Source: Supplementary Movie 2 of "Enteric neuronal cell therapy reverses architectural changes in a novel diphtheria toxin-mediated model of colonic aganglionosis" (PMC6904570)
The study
The authors make mice (Wnt1-iDTR) whose neural crest-derived cells, including enteric neurons and glia, carry the diphtheria toxin receptor. They inject diphtheria toxin (DT) into one spot of the mid-colon wall, intending to remove the enteric nervous system only there, then examine the gut and test transplanted enteric neuronal cells.

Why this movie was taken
It is part of the motility tests. It shows a colon from a Wnt1-iDTR mouse one month after DT injection; a companion movie shows a control colon. The whole colon, with its natural pellets inside, was removed and pinned at its oral and anal ends in a bath of warm, oxygenated Krebs solution. It is a single greyscale view with no fluorescent marker. A ruler (numbered 1 to 4, apparently cm) lies below. The injection site and the oral and anal ends are not labelled. Recordings were made in 10 min periods; the movie is sped up 16-fold, with no printed clock.

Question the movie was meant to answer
What contractions does this colon make, how often, how far and how fast do they travel, and do its contents move?

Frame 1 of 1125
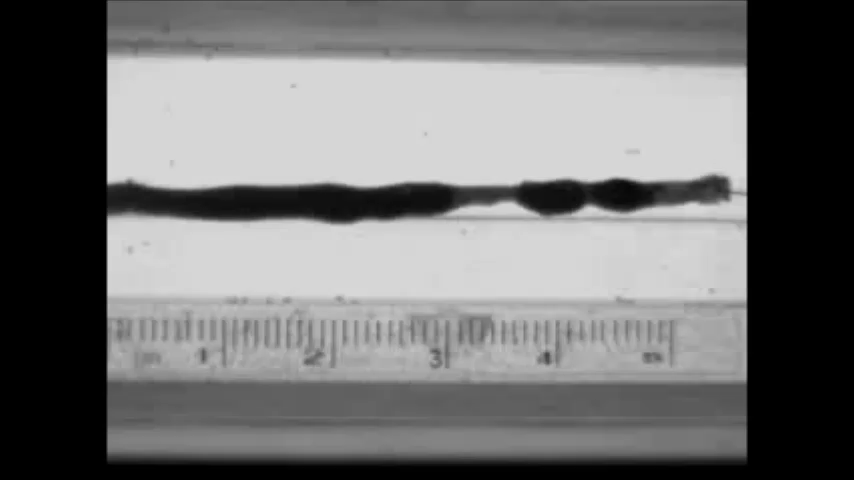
This is a whole mouse colon, cut off from brain and spinal cord, so any movement must come from its own wall. In a normal colon, circular and longitudinal smooth muscle is paced by interstitial cells of Cajal, which can drive ripples without nerves. Enteric neurons organise stronger propagating contractions: stretch or chemical stimuli excite muscle on the oral side of a pellet, largely through acetylcholine and tachykinins, and relax it on the anal side through nitric oxide and purines. Toxin should kill receptor-bearing neurons and glia at the injected spot, sparing muscle and Cajal cells, which are not neural crest-derived. The test is whether contractions still cross that spot and move contents.

At this moment the wall is holding a heavy load. Opaque contents fill an almost unbroken column about 3 cm long, with only shallow undulations where a control colon often shows separate pellets. Beyond it, the wall has closed down to an empty segment about 0.5 cm long, followed by two separate pellets and a nearly empty terminal stretch, which is probably the anal end. The packed column could be retention above a denervated segment, but soft proximal contents could look similar. A single frame cannot distinguish active contraction from resting tone in the narrow segment.

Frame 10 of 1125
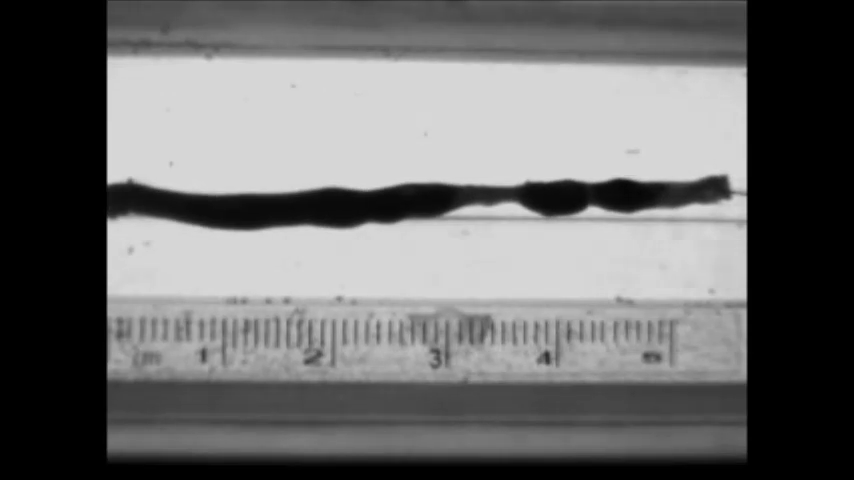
Over about 5 s of real time (10 min in 1125 frames), the loaded part of the colon bends but does not visibly propel. Its oral half bows sideways by up to about 1 mm, mostly in the last second or two, and both wall edges move the same way with little loss of width. A circular-muscle ring would instead draw opposite edges together. Because the ends are pinned, the bowing means that this stretch has gained slack, probably because longitudinal muscle there relaxed or because muscle shortened elsewhere, perhaps beyond the view. Contents shifting within the tube are another possibility.

The shallow bulges keep their places and the narrow segment stays closed. The column's leading end and the two pellets stay within about 0.3 mm of where they were, with no constriction sweeping behind them. The wall is therefore probably active, but this movement does not show whether nerves or only muscle and Cajal cells drive it, and five seconds is too short to judge whether propulsion has failed.

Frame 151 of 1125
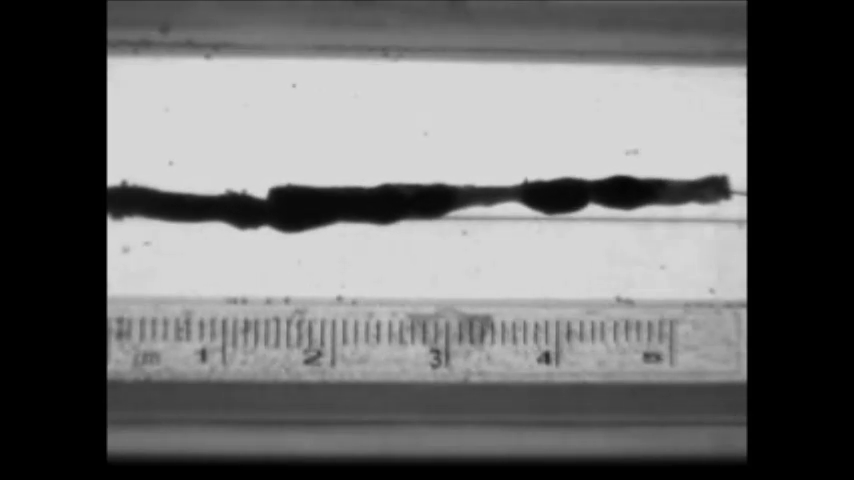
The oral colon now makes a strong contraction that travels, then stalls partway along the loaded column. Circular muscle first closes the oral wall and, about 15-17 s in, also pinches the middle of the load near 1.8 cm from about 3.1 to 2.4 mm, briefly trapping contents between two narrowed stretches. The mid-load pinch lets go, while the oral front advances from about 1.0 to 1.35 cm in some 11 s, roughly 0.35 mm/s. The wall ahead swells from about 3 to 4.4 mm and the puckered wall behind suggests that longitudinal muscle shortens too.

The front then stays there. The step softens for some 35-40 s without the oral wall refilling, then sharpens again at the same place about 45-50 s after the first peak. No new front arrives from the oral side, so this is probably one stalled contraction tightening again.

The column's leading end and the two pellets hardly move, so there is no net propulsion yet. Arrest here would fit the edge of a toxin-denervated segment, but the site is unmarked, and a bulky load could also stall the wave. Surviving oral circuits are likely, though muscle and Cajal cells alone remain possible.

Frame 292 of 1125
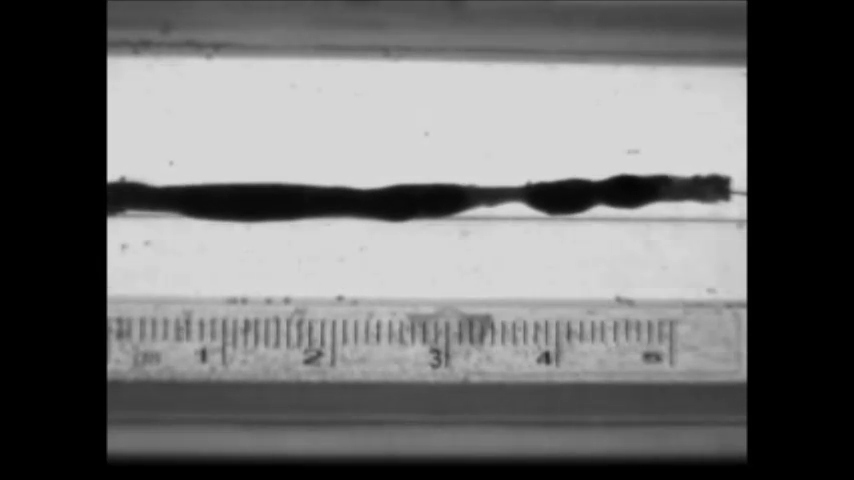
The stalled contraction breaks through and runs quickly along the load. Within about 5 s the swelling ahead of it passes from 1.6 to nearly 2.5 cm, about 2 mm/s and several times faster than its approach, so the stopping place near 1.4 cm is not an absolute block. It leaves circular muscle narrowed to about 2.4 mm near 2.1 cm. The column's leading end moves about 1 mm anally and then springs back, while the oral wall relaxes, smooths and refills, so the earlier step was muscle shortening and not a fixed stricture.

About 30-36 s after the breakthrough, a second, local squeeze deepens near 2.4 cm, from about 3.0 to 2.5 mm, with only faint oral puckers. The wall just ahead swells and the leading end shifts nearly 2 mm anally. The narrow segment shortens as it is pushed, but does not open, and the first pellet moves only about 1 mm. Most of the gain is lost over the next 15-20 s.

Peristalsis would pair oral contraction with relaxation ahead and keep the gain. Here the load recoils, perhaps because the segment ahead resists or because wall and contents move together. Oral tone is narrowing again now, beginning another contraction.

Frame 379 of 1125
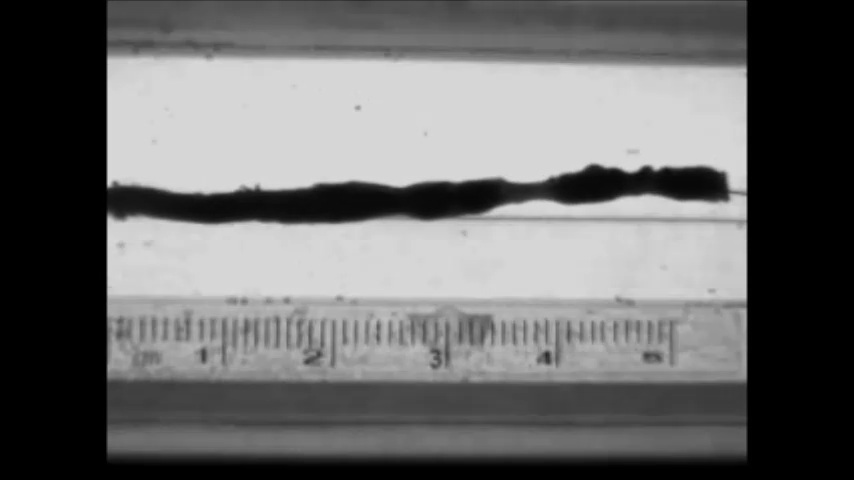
The oral wall now makes a sustained contraction that travels through the load. Over about 28 s the step between squeezed and loaded wall moves anally from about 0.8 to 1.7 cm, at roughly 0.3 mm/s, crossing the earlier stopping place with little delay. In the next few seconds the swelling ahead of it reaches about 2.2 cm and the wall at 2.4-2.6 cm narrows, so circular muscle is active almost to the end of the load.

Only then does the distal colon lurch. Within about 2 s of the step reaching 1.7 cm, a ring tightens between the two pellets, and over some 6 s the column's leading end, the narrow segment and the first pellet move 2-2.5 mm anally. The narrow segment lengthens slightly, so distal muscle is probably pulling these parts as well as any push from the load. The last pellet slides about 5 mm in 10 s and fills the terminal stretch, while the wall behind it puckers and lengthens.

A ring behind the pellet with room made ahead of it resembles peristalsis. The close timing would fit a signal that crossed the narrow segment through nerves, but muscle coupling, stretch or pull could also have started it. The load itself does not pass through.

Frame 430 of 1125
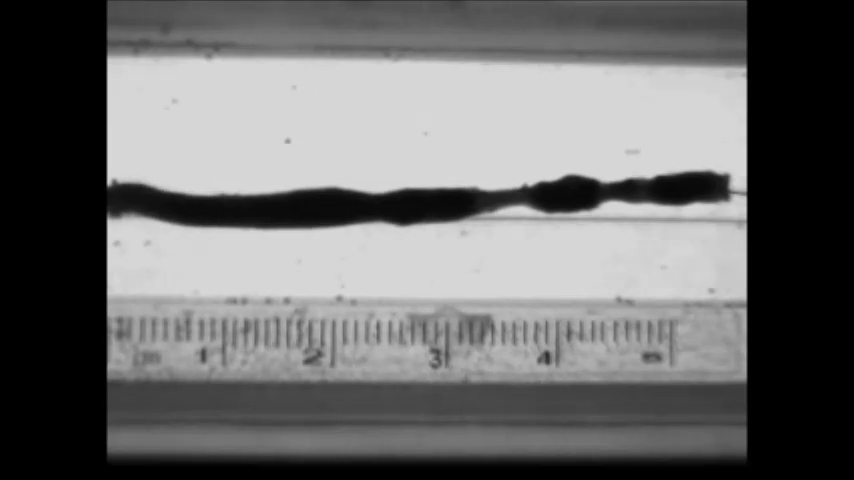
The colon now relaxes and gives back most of what the travelling contraction achieved. Over about 27 s, the column's leading end, the closed segment and the first pellet return roughly 2 mm orally, while the oral wall loses its last puckers. These parts move nearly as one, and the closed segment keeps its length, so the earlier lurch was probably mostly wall dragged along with its contents, then recoiling elastically or as longitudinal muscle lengthened. It was not transit through the lumen.

The return is uneven. About 18 s in, the same parts jerk anally by about 1 mm and lose most of that gain within some 4 s, with no travelling ring visible. The wall between the two pellets shortens by nearly the same amount, so longitudinal muscle there is probably pulling; whether nerves or muscle and Cajal cells drive it is unclear.

Only the last pellet keeps its place in the terminal stretch. The wall behind it lengthens by nearly 3 mm and stays narrow, probably helping to hold it there. That distal step is the one lasting gain, while the main load remains behind a segment that has not opened.

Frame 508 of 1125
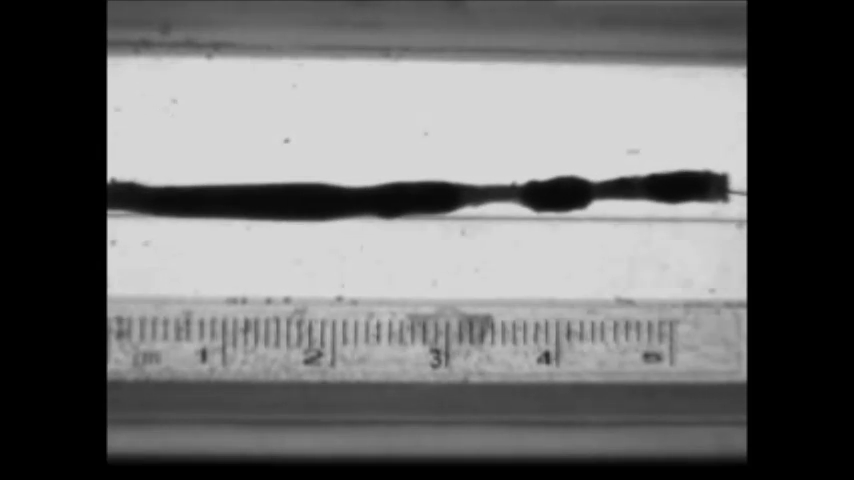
The colon is between strong contractions, but its distal wall keeps pulling rhythmically. About every 10 s the first pellet and the column's leading end jerk anally by 1-2 mm within 2-3 s, then slide back more slowly. At each jerk the wall between the two pellets shortens by about the same amount, from roughly 6 to 4.5 mm, while the last pellet stays put. The closed segment is not compressed, so this is a pull from the anal side, probably by longitudinal muscle, and not a push by the load. A beat this regular could come from muscle and Cajal cells, though residual nerves could pattern it.

Over the same 42 s the oral half straightens, bows and straightens again at nearly constant width, so longitudinal rather than circular muscle is probably doing most of the work there. Bowing and distal position do not always change together, so the two halves are only loosely linked.

No sharp oral step forms or travels. This pause could be refractoriness after the long contraction, or just variable timing. The closed segment does not open, the last pellet keeps its distal gain, and the main load has not advanced.

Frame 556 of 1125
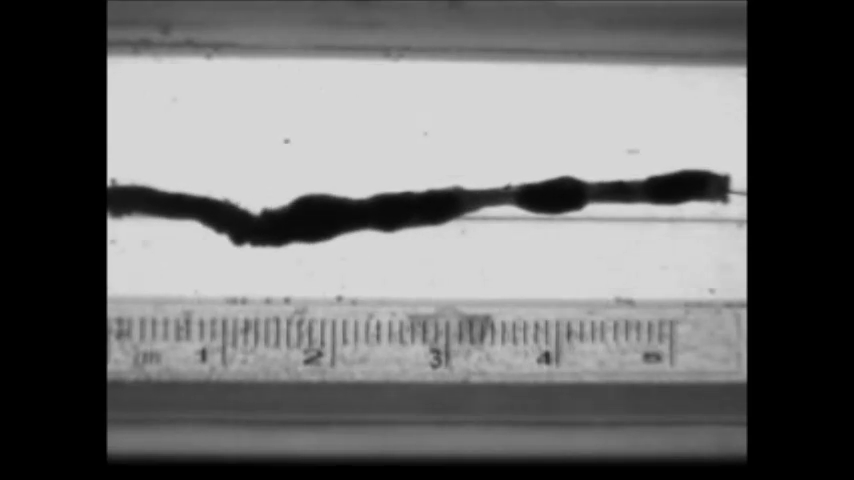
The pause ends with a new propagating contraction. It appears in the oral wall about 8 s after the pause, and circular muscle carries the narrowing front from about 0.3 to 1.2 cm in roughly 13 s, about 0.6-0.7 mm/s, twice the speed of the last wave over the same stretch. Such orderly anal spread fits surviving oral nerve circuits, though muscle and Cajal cell coupling could also carry a wave.

As the front nears 1.2 cm, the column's leading end, the closed segment and the first pellet jump anally by about 1.5 mm. The wall between the two pellets shortens and the closed segment keeps its length, so this is another of the rhythmic distal pulls, perhaps added to the load's push. Within about 4 s these parts spring back.

The front moves on without a long stop and passes 1.35-1.4 cm, where the first contraction stalled. The wall ahead swells to about 4.5 mm and the contracted wall behind puckers and buckles sideways, as expected if longitudinal muscle in the load is drawing the distal colon back and feeding in slack. The narrow segment still has not opened, and the last pellet stays put.

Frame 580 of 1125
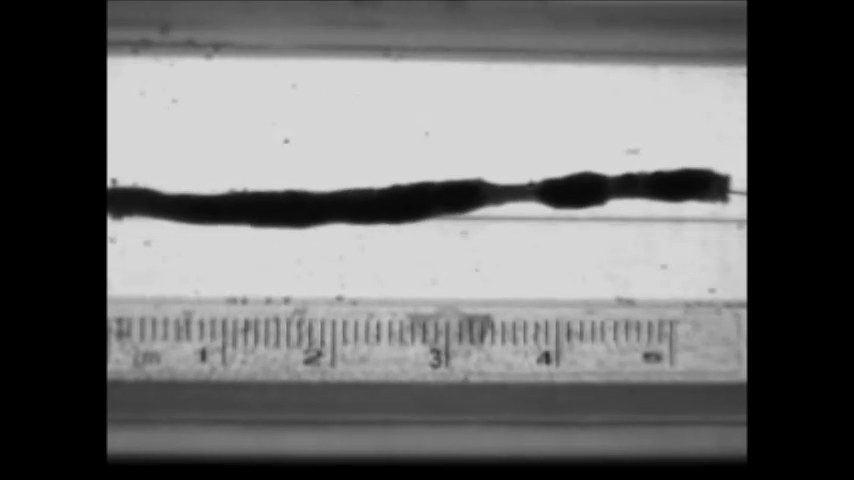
The contraction keeps going. In the first 5 s or so its step moves from about 1.4 to nearly 1.9 cm, around 1 mm/s, while the swelling ahead spreads and fades and fine puckers appear along the load almost to its leading end. Circular muscle then releases over some 9 s, so the notch and puckers flatten. Three contractions have now passed 1.3-1.4 cm, so a fixed block there is unlikely.

As the front moves on, the column's leading end, closed segment and first pellet jump anally, the pellet by nearly 2 mm, then slip mostly back. A second jump follows in the last 2 s, when the loaded wall straightens and no circular ring is visible. The wall between the two pellets shortens each time, from about 6 to 4.5 mm, without compression of the closed segment beforehand. Distal longitudinal muscle is therefore probably pulling the slack straight, at the same rhythm as before.

The closed segment does not open, and the last pellet stays put. This is wall and contents shifting together, not transit.

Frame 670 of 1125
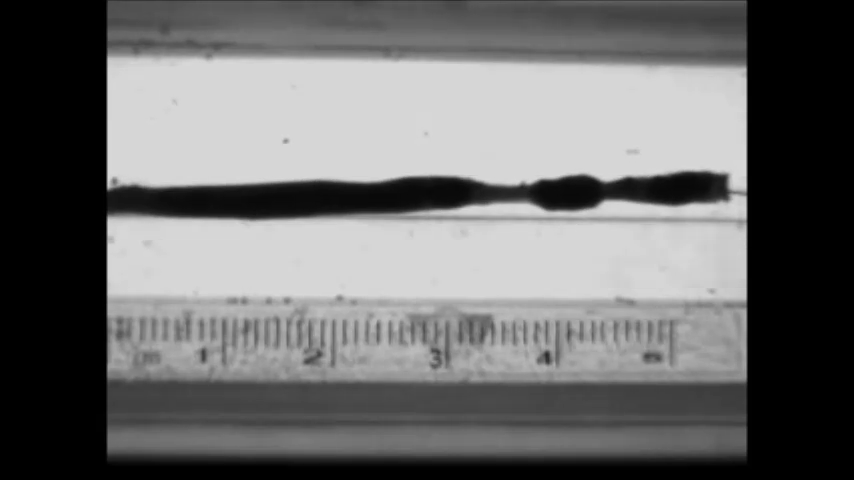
The colon mostly relaxes and recoils, then squeezes locally near the anal end of the load. Over the first 24 s or so, the oral bow flattens, while the column's leading end, the closed segment and the first pellet slip about 1 mm orally. The wall between the two pellets lengthens from roughly 4.3 to more than 5 mm, as the distal longitudinal muscle probably releases its shortening, and it then resumes its small rhythmic pulls.

About 35 s in, the oral wall roughens and the loaded wall narrows near 2.2 cm to about 2.8 mm; over the next 6-7 s the waist shifts to about 2.4 cm with a step at its anal border. Circular muscle is thus probably active here, in the same stretch that earlier squeezes reached, and bending exaggerates it a little. No front travels in from the oral side, so it may have arisen locally. The leading end advances by only about 0.5 mm. Within some 8 s the step softens, the column straightens and that small gain is lost.

The narrow segment stays closed and the last pellet stays put. Circular muscle close to that segment can therefore contract, but these squeezes are weak and shallow, so they do not show whether the segment resists or simply receives too little push.

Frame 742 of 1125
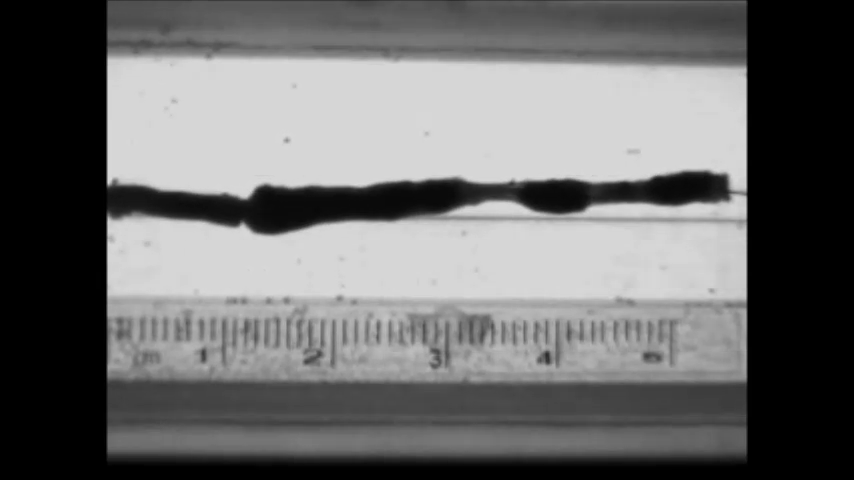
The oral wall launches another propagating contraction, about 80 s after the previous travelling one began, so this part of the colon still repeats an organised anal-going pattern. Circular muscle carries the narrowing front from about 0.2 to 1.2 cm in 26-28 s. It slows from roughly 0.4 to 0.25 mm/s, then holds near 1.2 cm for the last 6 s. Slowing against the load is plausible, with surviving oral nerve circuits or muscle and Cajal cells driving the wave.

While the front holds, its ring tightens into a deep notch and the wall just ahead swells beyond 4 mm. In those same seconds, the column's leading end, the closed segment and the first pellet move about 1-1.5 mm orally, while the wall between the pellets stretches to more than 6 mm. Longitudinal muscle in the loaded wall is probably shortening and gathering the distal colon toward the ring, helped by relaxation of the distal muscle after its last rhythmic pull.

The narrow segment stays closed and the last pellet keeps its place. This pause could still be temporary, since the first contraction held near here before it crossed.

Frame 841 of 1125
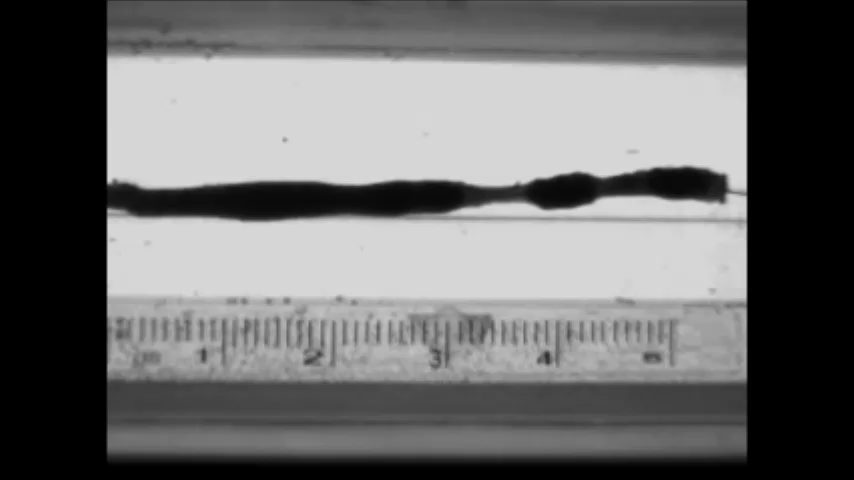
The travelling contraction crosses its pausing place in weakened form. Over about 12 s the swelling ahead of the notch moves from about 1.4 to 1.9 cm, near 0.4 mm/s, and subsides, while the oral wall behind stays narrow, bows and puckers. The step flattens as it goes, so circular muscle is squeezing less deeply beyond 1.4 cm. Load, weaker excitation or poorer conduction there could all explain that.

About 30 s in, a shallower waist appears near 1.8 cm and over the next 6-7 s shifts to 2.2 cm, narrowing the wall there to about 2.6 mm: a second, local circular squeeze moving anally at roughly 0.6 mm/s. Around then, and again some 10 s later, the column's leading end and first pellet jerk anally by about 1 mm and fall back. Each time the wall between the pellets shortens, so the rhythmic distal pull accounts for most of the movement.

By the end the oral wall is smooth and refilled to about 3.4 mm at 1.2 cm, so contents have probably slipped back orally as tone fell. The narrow segment lengthens slightly but never opens, and the last pellet stays put.

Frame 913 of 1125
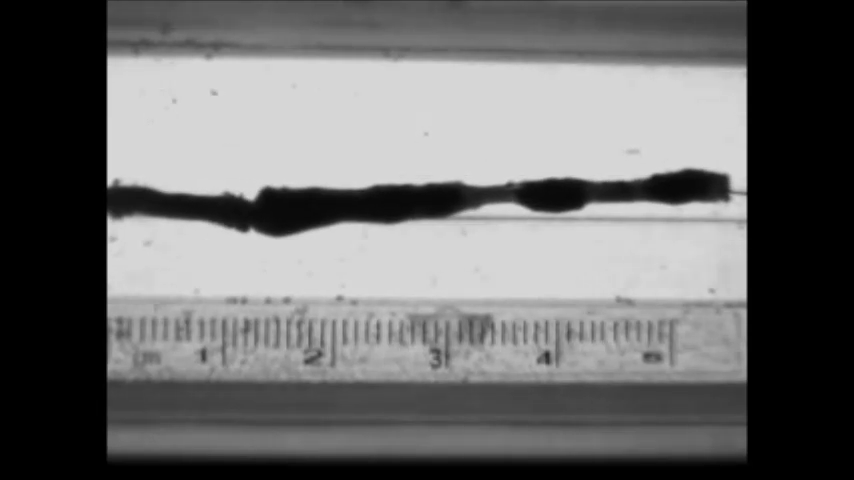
The oral wall fires another propagating contraction, roughly 90 s after the last one began; earlier gaps were longer, so the rhythm recurs without being regular. Circular muscle carries the narrowing front from about 0.5 cm to nearly 1.2 cm at about 0.3 mm/s, then slows sharply as it reaches 1.2-1.3 cm. There it tightens into a notch with puckered wall behind, and the load ahead swells to about 4.4 mm.

While the front is still advancing, the column's leading end shifts anally by nearly 1 mm and the first pellet by about 1.5 mm, as the wall between the pellets shortens in its usual rhythm. Within the next 6 s or so, as the notch forms, they spring back, the pellet furthest, and the closed segment ends slightly shorter. Longitudinal shortening in the loaded wall probably adds to the recoil.

Repeated slowing here could reflect weak conduction or simply the resistance of the load. Earlier crossings argue against an absolute block, and this wave may yet continue. Surviving nerves remain plausible but unproven. Nothing enters the closed segment, and the last pellet stays put.

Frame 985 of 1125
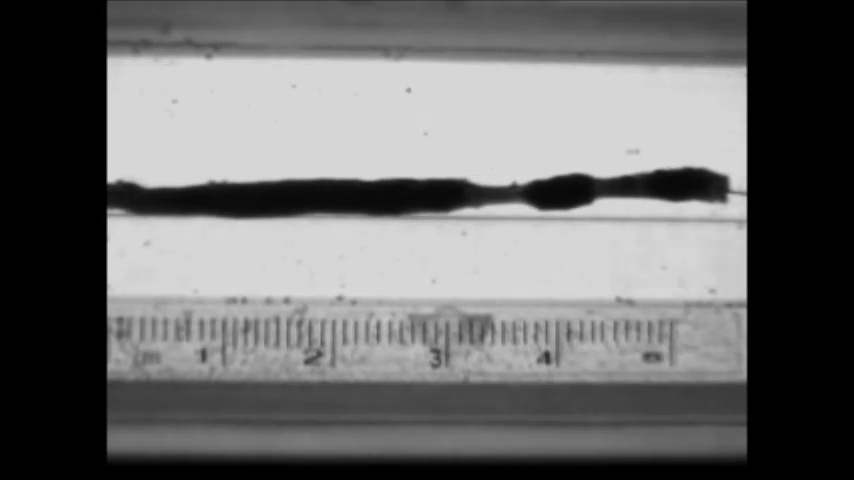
The wave that slowed at 1.2-1.3 cm breaks through. Within about 5 s the step moves from 1.3 to 1.8 cm, about 1.5 mm/s at its fastest, and the swelling ahead reaches about 2 cm. The wall behind stays narrow, bent and puckered, and fine puckers spread along the rest of the load. The squeeze then broadens and shallows over some 20 s, with bending exaggerating part of the dip near 1.5-1.9 cm. The usual slowing place therefore delays waves without blocking them; load or poorer local excitation could do this.

As the step runs on, the column's leading end moves anally by about 1 mm and the first pellet by nearly 2 mm. The closed segment lengthens while the wall between the pellets shortens, so distal muscle is probably pulling; most of the gain is then lost in smaller back-and-forth movements. The oral wall meanwhile refills to about 3 mm at 1.2 cm, so contents have probably slipped back as tone fell. In the last 13 s, the loaded wall bows and straightens at nearly constant width, as expected from longitudinal muscle.

The closed segment never opens and the last pellet stays put: another contraction has yielded no transit.

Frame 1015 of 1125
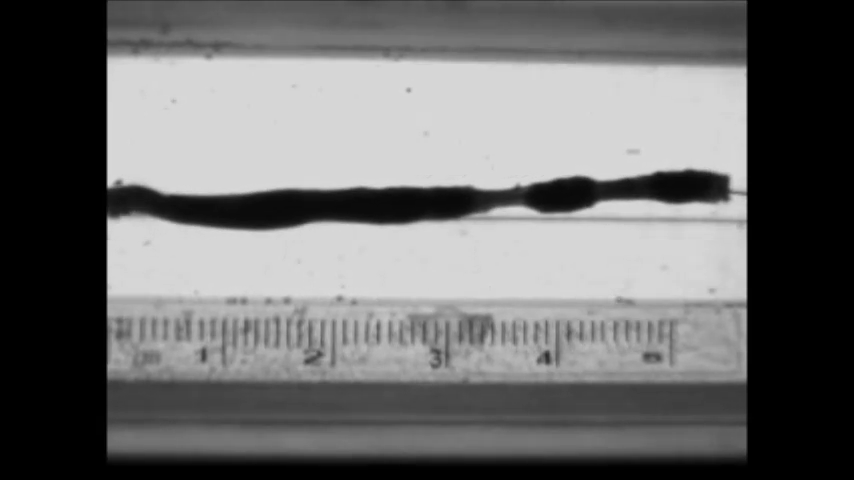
A local squeeze now closes briefly on the middle of the load. About 5 s in, the wall near 1.8 cm narrows from roughly 3.2 to 2.5 mm and the wall on its oral side swells, and within the next 2-3 s the waist has largely softened. Circular muscle is probably acting here, with bending exaggerating the dip. No front is seen travelling in from the oral side, so this could be a local contraction or a late remnant of the previous wave. Contents are displaced mostly orally.

The distal movement comes later. About 11-13 s in, the column's leading end and first pellet jump anally by about 1.5 mm and the distal colon arches. The wall between the pellets shortens by nearly 2 mm at the same moment, while the closed segment is not compressed. That is the pattern of the rhythmic distal pull by longitudinal muscle, not of a push from the oral side, and the earlier waist had already relaxed. Within about 3 s roughly half or more is lost.

The closed segment ends slightly shorter than it began but does not open, and the last pellet stays put.

